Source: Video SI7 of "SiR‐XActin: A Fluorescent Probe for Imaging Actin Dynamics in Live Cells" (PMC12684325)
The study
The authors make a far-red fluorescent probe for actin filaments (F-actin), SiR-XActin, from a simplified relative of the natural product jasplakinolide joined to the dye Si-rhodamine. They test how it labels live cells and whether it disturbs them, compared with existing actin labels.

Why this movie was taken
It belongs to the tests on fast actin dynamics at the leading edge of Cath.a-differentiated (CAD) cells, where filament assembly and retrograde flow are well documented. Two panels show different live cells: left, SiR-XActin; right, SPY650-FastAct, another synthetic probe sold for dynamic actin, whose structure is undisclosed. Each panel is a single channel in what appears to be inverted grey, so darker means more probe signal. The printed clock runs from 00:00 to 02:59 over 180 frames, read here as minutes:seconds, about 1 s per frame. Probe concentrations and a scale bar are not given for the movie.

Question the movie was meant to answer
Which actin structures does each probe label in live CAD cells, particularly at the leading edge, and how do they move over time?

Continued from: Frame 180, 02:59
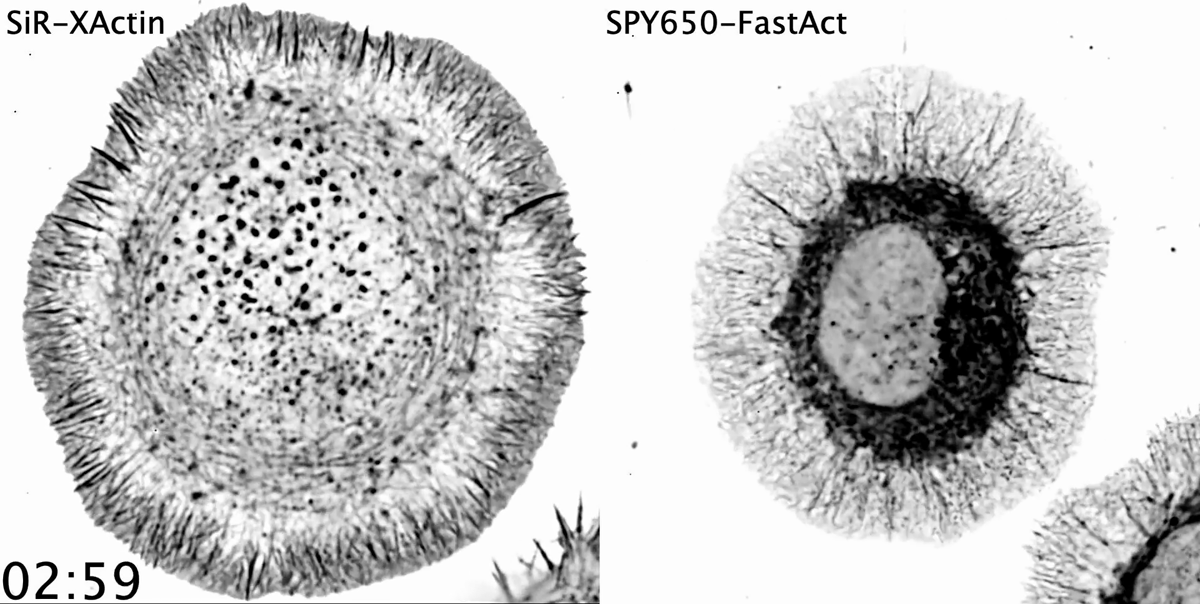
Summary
Each CAD cell keeps an almost fixed outline while its actin treadmills behind it. Retrograde flow is visible all round both cells, fastest near the rim and slower toward the cell body, as in other spreading cells (PMC2535565). It starts at about 13% of the cell radius per minute in the SiR-XActin cell and 24% in the SPY650-FastAct cell, and falls to about 5% and 16% by 02:59. With nearly stationary rims, net assembly at the edge must have fallen too.

In the SiR-XActin cell, radial bundles fringed a lamella of circumferential arcs. Actin foci at the base of the lamellipodium were carried inward, condensing and dispersing as they went: an early knot broke up by 00:34, new foci stood by 01:37, and one shrank between 02:23 and 02:46. A thick radial bundle, zipped together by 02:15, outlasted the focus inside it, and bundle tips later poked beyond one stretch of rim. By 02:59 much of the fringe looked finer, through turnover or focus drift. Central puncta did not flow, and enlarged.

In the SPY650-FastAct cell, individual ribs strengthened, frayed (after 01:29) or thinned (after 02:19) while features along them moved in toward a stable, granular perinuclear mass.

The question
The movie largely answers this. SiR-XActin marks radial bundles, meshwork, arcs and central puncta (00:00, 01:37), while SPY650-FastAct marks radial ribs, fine lamellipodial texture and a strong perinuclear signal (00:00, 02:23). The identity of the puncta and perinuclear granules is unproven. Both probes report coherent retrograde flow from the first seconds (00:14), along with bundles and foci changing within seconds to tens of seconds (00:34, 01:37, 02:23). There is no scale bar, so speeds can be given only relative to cell size. The faster flow under SPY650-FastAct compares one cell with another, so it cannot rank the probes, and without an unlabelled control, stabilisation cannot be excluded.

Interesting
1. Flow slows in both cells, by about 60% under SiR-XActin and a third under SPY650-FastAct. Jasplakinolide itself cuts flow in neuronal growth cones to about half within three minutes, with retraction of the leading edge (PMC3281045); here the SiR-XActin rim did not retract overall. I am confident of the slowing, not its cause: probe, light dose or natural variation. Lower probe and light doses, and a control labelled with fluorescent actin, would separate these.

2. Foci at the lamellipodium base of the SiR-XActin cell ride the flow and slow as they near the lamella, condensing and dispersing over tens of seconds. They could mark compression or myosin-driven collapse of bundles. Imaging myosin II alongside actin, with and without blebbistatin, would test it.

3. Central SiR-XActin puncta hold position while the network outside flows, and the area they cover roughly doubles, through more and larger puncta. They could be podosome-like ventral foci, though tethered vesicles, probe uptake or slight focus drift remain possible. TIRF imaging with cortactin, vinculin and endosome markers, plus Arp2/3 inhibition, would separate these.

4. SPY650-FastAct signal stays concentrated around the nucleus and strengthens after about 02:00, whereas the SiR-XActin cell shows no such mass. I favour endomembranes over dense cortical actin or a different focal plane, with moderate confidence; z-stacks with organelle markers, latrunculin treatment and both probes in matched cells would tell.

